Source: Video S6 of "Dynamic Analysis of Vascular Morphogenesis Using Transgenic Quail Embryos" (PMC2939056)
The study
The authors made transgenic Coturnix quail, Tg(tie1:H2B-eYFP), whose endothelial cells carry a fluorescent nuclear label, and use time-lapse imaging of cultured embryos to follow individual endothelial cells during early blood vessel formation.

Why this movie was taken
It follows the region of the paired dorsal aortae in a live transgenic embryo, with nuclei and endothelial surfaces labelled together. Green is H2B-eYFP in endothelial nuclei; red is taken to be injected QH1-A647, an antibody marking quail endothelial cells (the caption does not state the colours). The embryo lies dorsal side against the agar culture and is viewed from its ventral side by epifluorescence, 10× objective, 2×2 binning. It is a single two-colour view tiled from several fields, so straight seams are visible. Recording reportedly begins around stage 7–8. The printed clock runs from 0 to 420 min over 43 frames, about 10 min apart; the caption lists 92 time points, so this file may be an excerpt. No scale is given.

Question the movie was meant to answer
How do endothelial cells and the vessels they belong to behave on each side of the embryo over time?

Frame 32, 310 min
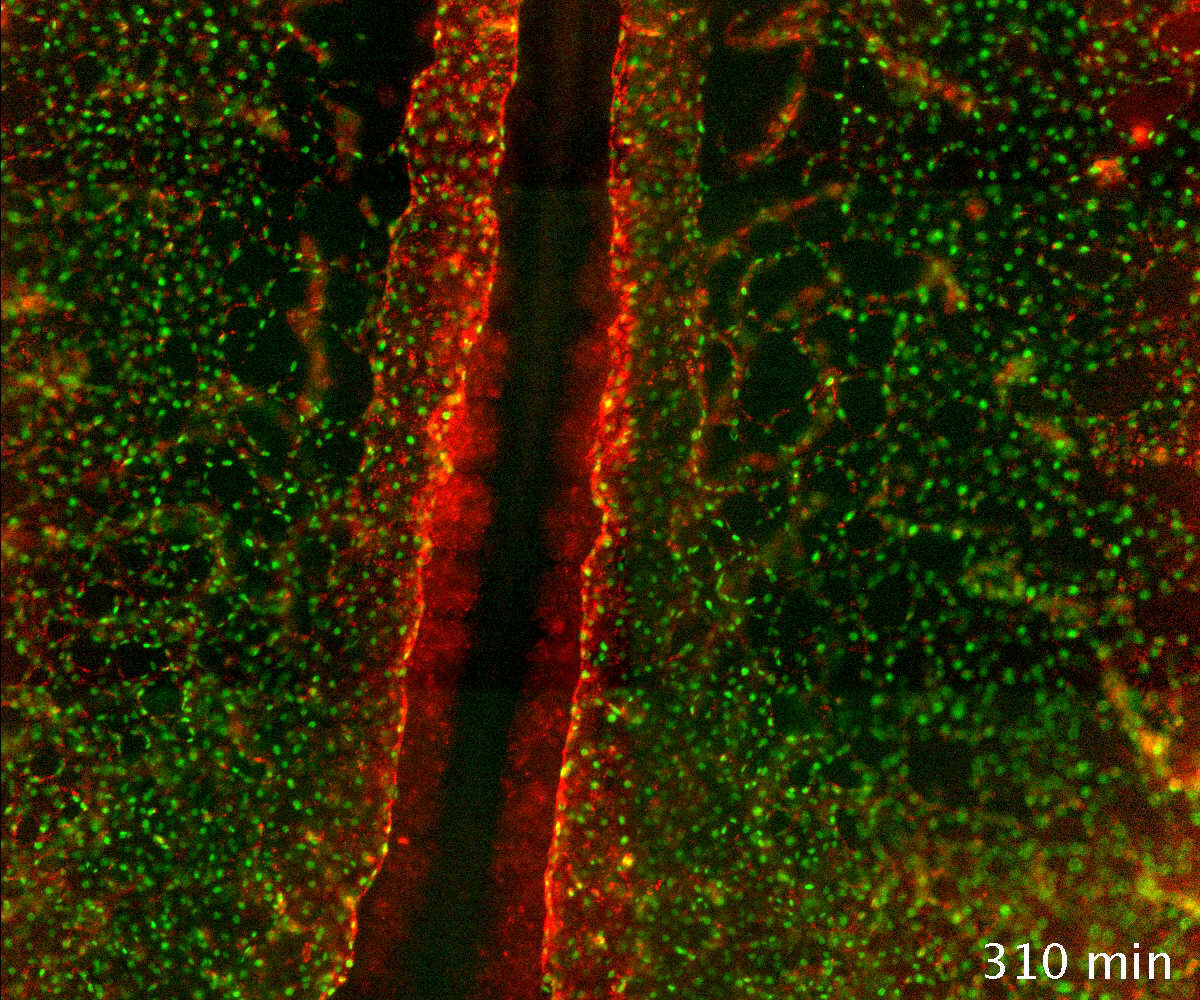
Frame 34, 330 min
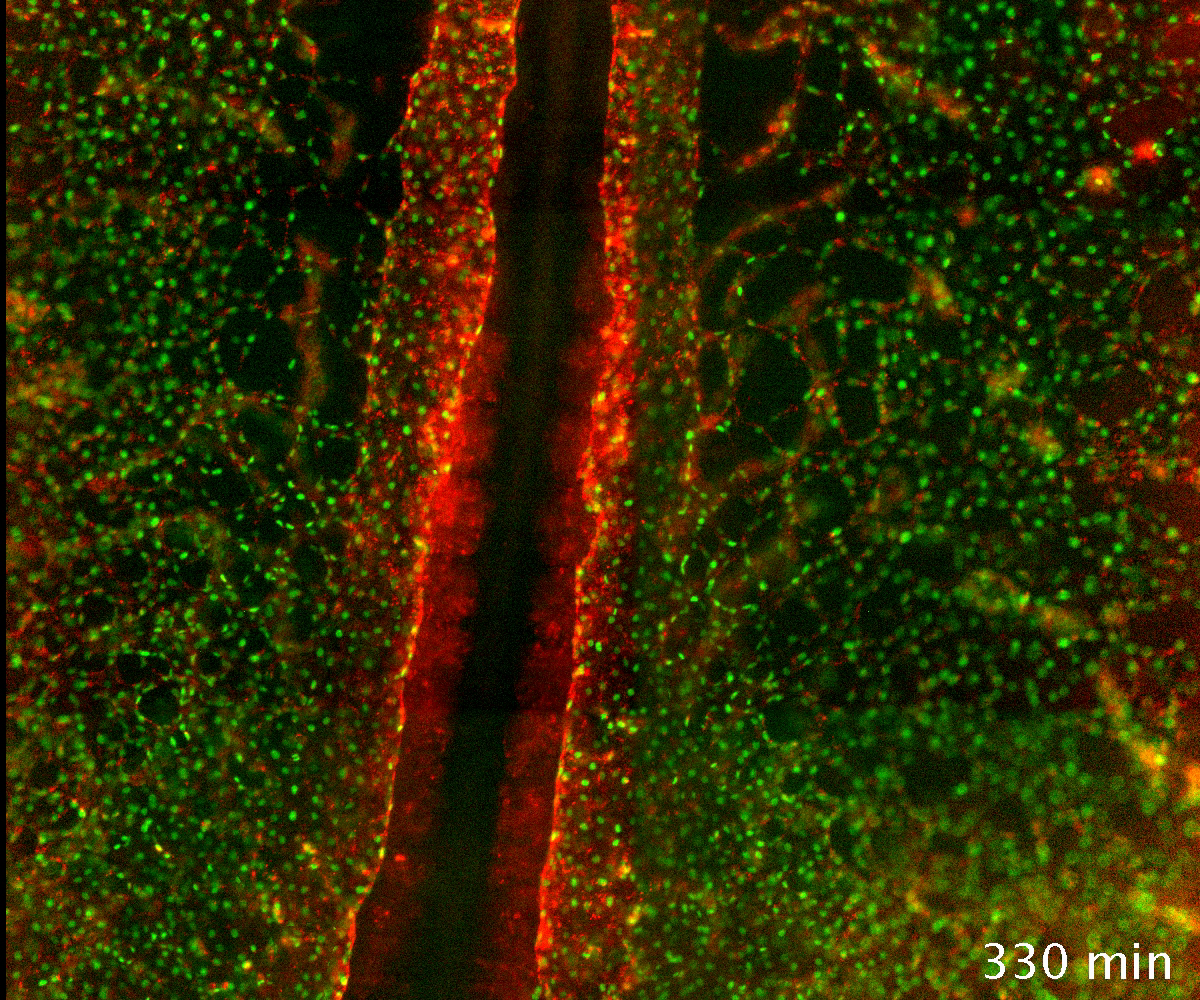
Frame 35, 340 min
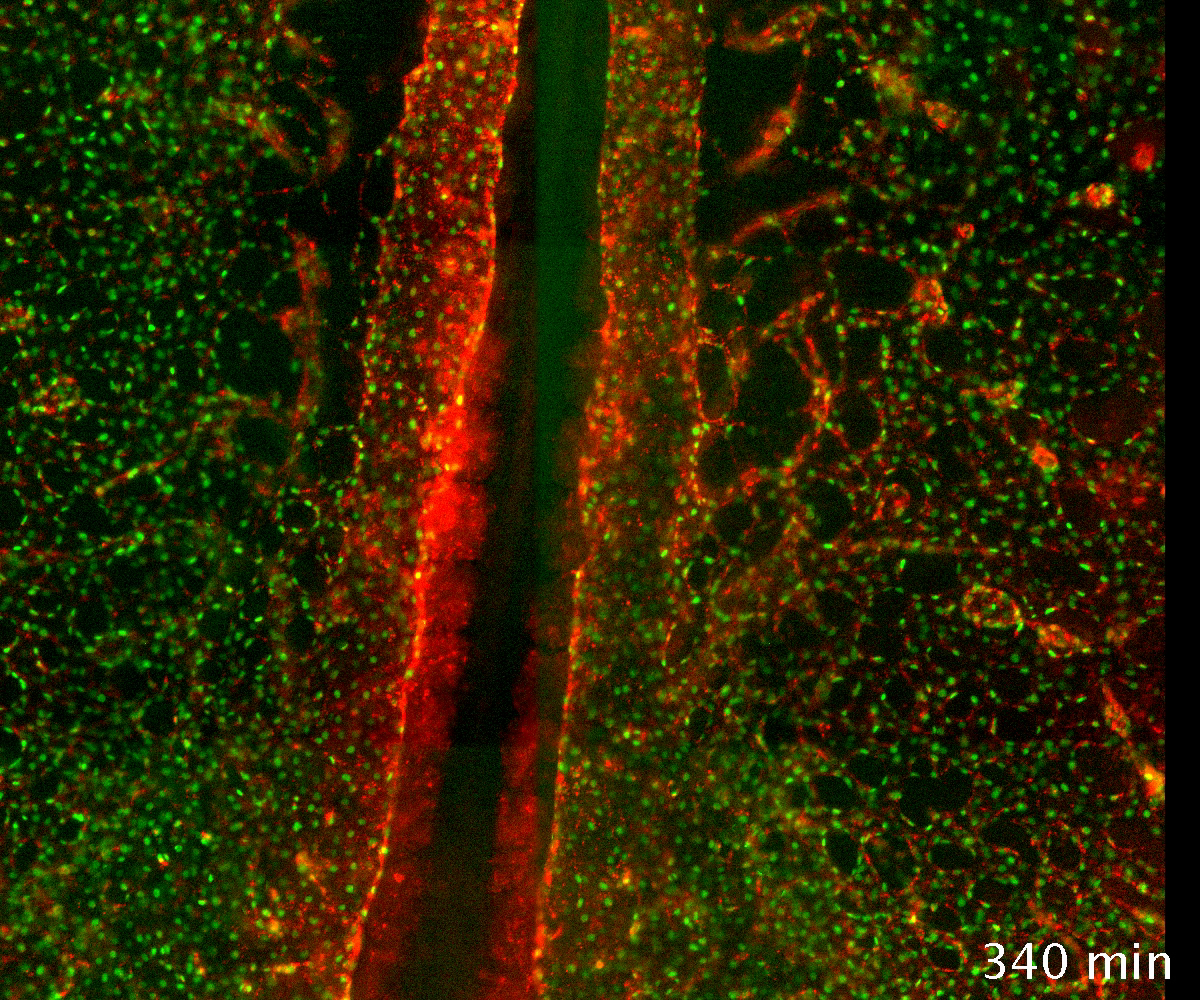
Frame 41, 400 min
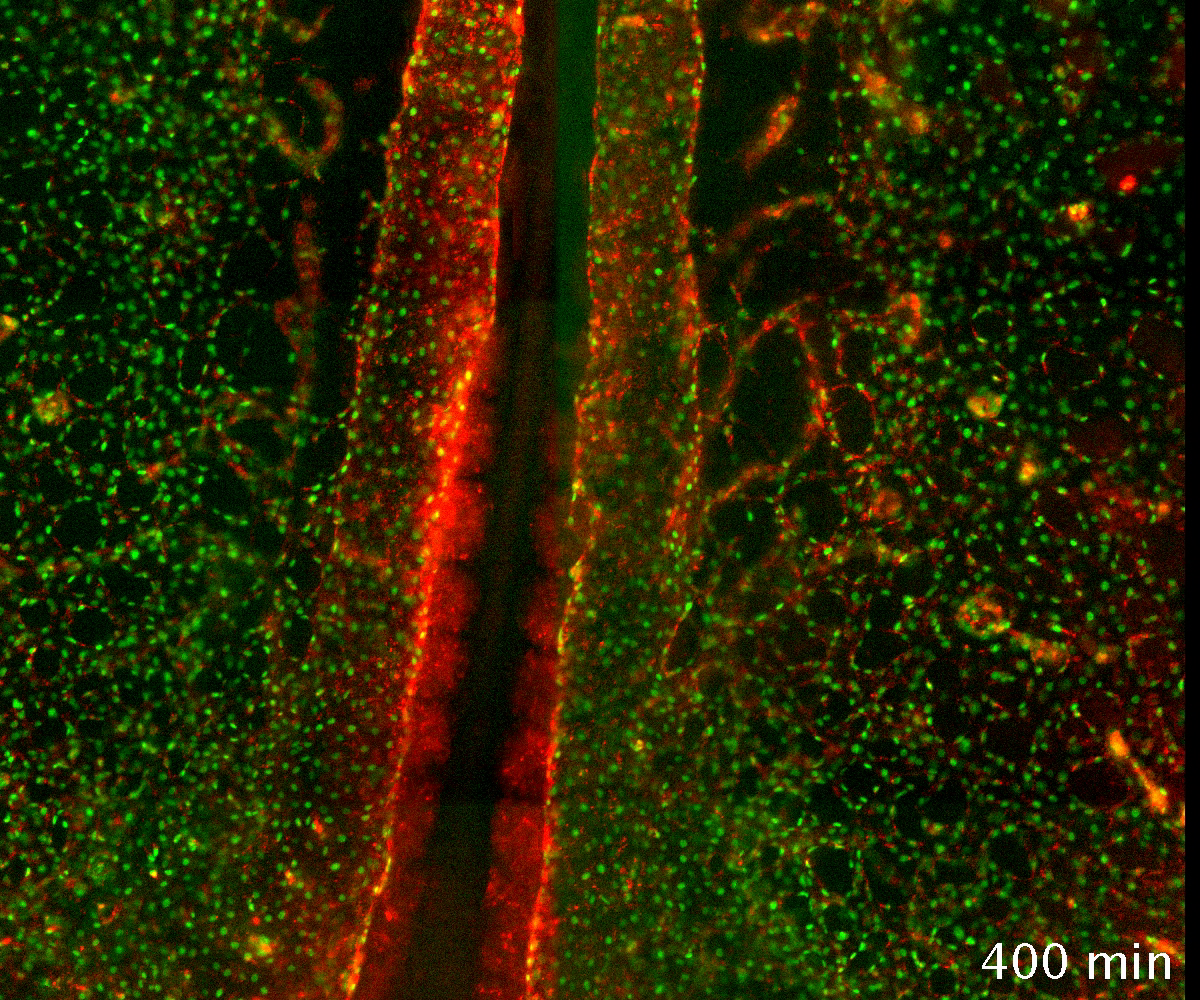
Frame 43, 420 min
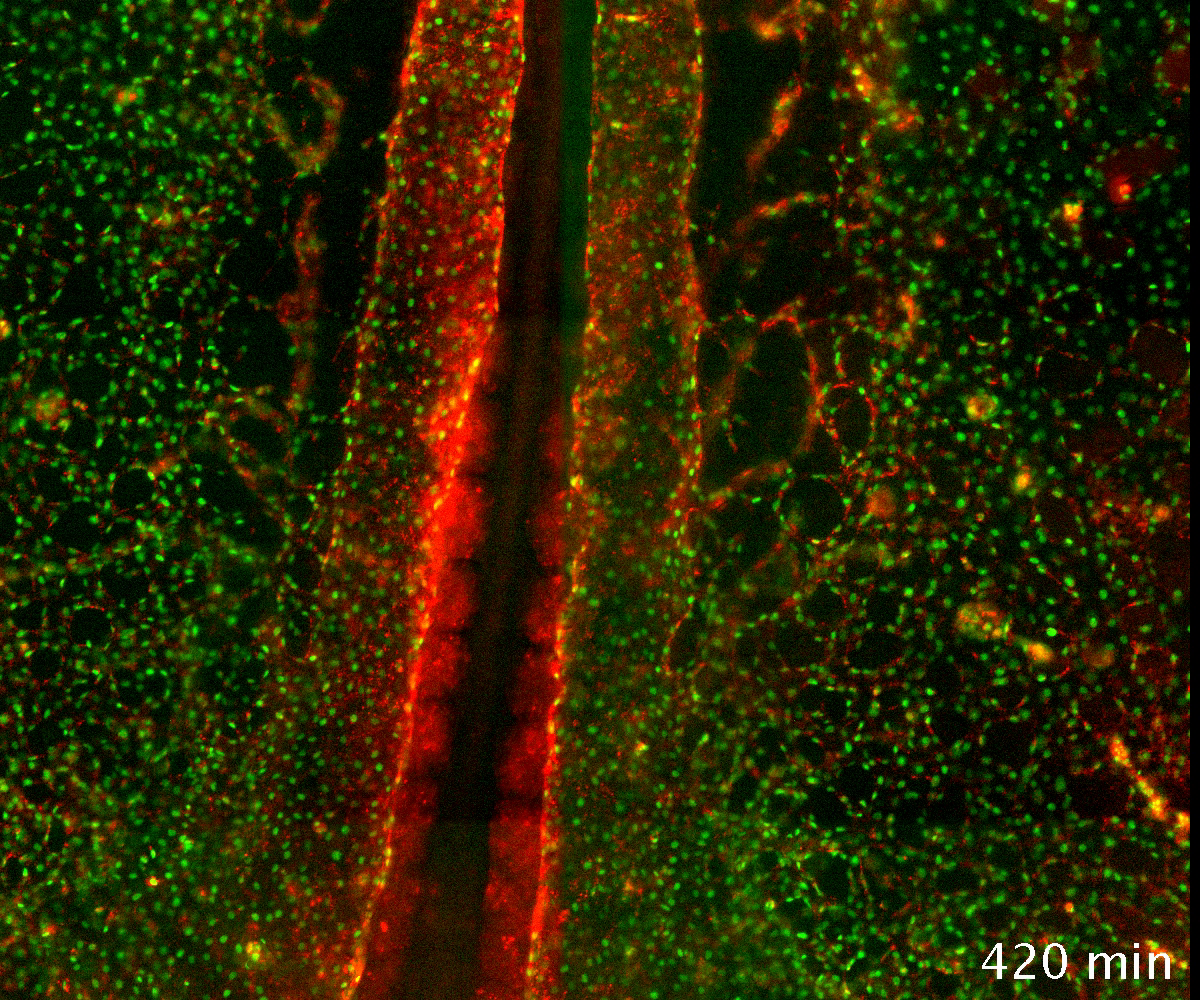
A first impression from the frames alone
Aortic endothelial cells move headward together on both sides once the vessels are continuous. In the frames, aortic nuclei on both sides advance past nearly stationary somites, by up to nearly half a somite length between frames 35 and 41, while the distant plexus drifts slightly tailward. The motion becomes clear only after both aortae are continuous (frame 20) and their medial walls are smooth (about frame 26). Headward is upstream for aortic blood, and migration against flow is known in other vessels, but no flow is visible here. Inference: joining into one sheet may let cells share a polarity before, or just as, circulation starts. The source authors may already have described this motion.

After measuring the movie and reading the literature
Aorta cells move headward, as already reported
In this quail embryo nearly all tracked cells of both young aortae travel towards the head past almost still body segments, but the paper that published the movie already says so, and what sets them moving is untested.

Two tests the cause needs could not be run: endoderm and matrix at aortic depth are unlabelled, and the movie shows neither flow nor heartbeat. What follows establishes the motion, not its cause.

Aortic cells do advance towards the head. Between frames 38 and 41, 68 of 72 tracked aortic nuclei moved headward relative to somites, against 51 of 197 in the distant plexus. An independent correlation method gives 24 px (left) and 30 px (right) in the hour from frame 35, about 0.35-0.4 of a somite pitch. Time reversal flips the sign and unrelated frames give no peak. The motion stops at about 115 px from the medial wall on both sides, which argues against broad carriage by tissue. An earlier reading of that edge at 80 px was wrong: the strip mixed aorta and plexus. Stage jumps and a mosaic change exist but cannot move neighbours in opposite directions.

All four other movies opened show headward aortic motion. S8 is probably the same embryo, S9 was measured without a somite reference, and S2 is weak and low in resolution.

The proposed trigger, joining into one sheet, cannot be judged here. Strong motion does follow continuity on both sides. But by eye the left vessel is continuous through the middle by about frames 10-12 and the right by about 18-20, while both turn strongly headward together at about frames 26-32. That leans against each vessel's own joining as the timer. The onset is also untidy: right-side nuclei lean headward before their gaps close, then pause at frames 20-23 (18 of 41), and left medial nuclei lean headward by 17-20. In 26-29 even the right plexus drifts headward. This is one embryo with two vessels.

The finding is already in print. The caption of this movie announces anteriomedial rotation of the aortae; S7 and S8 captions, Results and Discussion describe upstream, rostral movement; Figure 5 plots it. The authors leave the driver undefined and suggest ingressing cells and tissue movement.

First flow is the leading guess: a later paper on this line puts it at about HH10, and polarity or migration against flow is documented or assumed for other vessels. Push by entering cells remains open. Comparing onset with first heartbeat, with and without cardiac arrest, would decide. As a scan result this is a correct rediscovery, with a small, unreplicated timing detail left over.

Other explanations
1) Joining into one sheet gives cells a shared polarity (first reader), about 15-20%. For: strong motion on both sides comes after continuity. Against: the left wall is continuous through the middle band by about frames 10-12, the right only by about 18-20 (by eye), yet both become strongly headward together, about frames 26-32: lags of roughly 2.5 and 1.5 h. Irregular right-side motion appears before its gaps close (11-14, 17-20). This is n=1 embryo, two vessels. My attempt to measure gaps from nuclei was uninformative: largest gap 16-21 px left, 19-29 px right, even where a gap is visible.
2) Push by cells entering from plexus, or tissue and matrix stretch, about 30-35%. For: authors name ingression and tissue movement as possible drivers; same-depth endoderm and matrix are unlabelled; somites and plexus move tailward. Against: cells 115-160 px from the wall do not share the motion (left 13/36, right 17/29 headward in 38-41).
3) Drift, seam, focus or projection artefact, under 3%: two methods, local reference, opposite-sign plexus, other movies.
4) Somites alone moving tailward, under 3% as a full account: -0.9 to -2.5 px in 35-41, though about a third of relative motion in 29-35.

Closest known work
Nearest: PMC2939056 (opened, the source): same motion, same movie, same somite frame and upstream wording. What is left as new is only an unreplicated timing detail. PMC3667859 (opened in passages): same quail line, flow and free Tie1 cells from about HH10; circulating cells, not wall migration. PMC4401640 (opened in passages): mouse retina and zebrafish, polarity against flow and turning on flow onset; other vessels. PMC7478591 (opened in passages): quail yolk sac model assuming migration against flow; not aorta. PMC5607254 (listing text only): mouse dorsal aorta without flow, vessel connections and fate.

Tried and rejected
Withdrawn on recheck: a steady weak right-side start from frame 12 (spot tracks are irregular), a left start only at frames 21-25 (medial tracks lean headward at 17-20), and a sharp edge at 80 px (that strip mixed lateral aorta with plexus; right 80-160 px was headward, -3.7±0.9 to -4.9±1.1). The edge is at about 115 px. Nuclear gap length failed as a continuity measure. Whole-frame registration cannot separate tissues. The head-most band was not relied on: weak somite texture and a seam. The -10.5 px right-side value at the frame 34-35 mosaic switch was not used, and the 32-35 tracks cross that switch. Frames 1-8 were not used for onset: traced walls are extrapolated there. Searches found no cardiac-arrest test of this motion, which is not proof of absence.

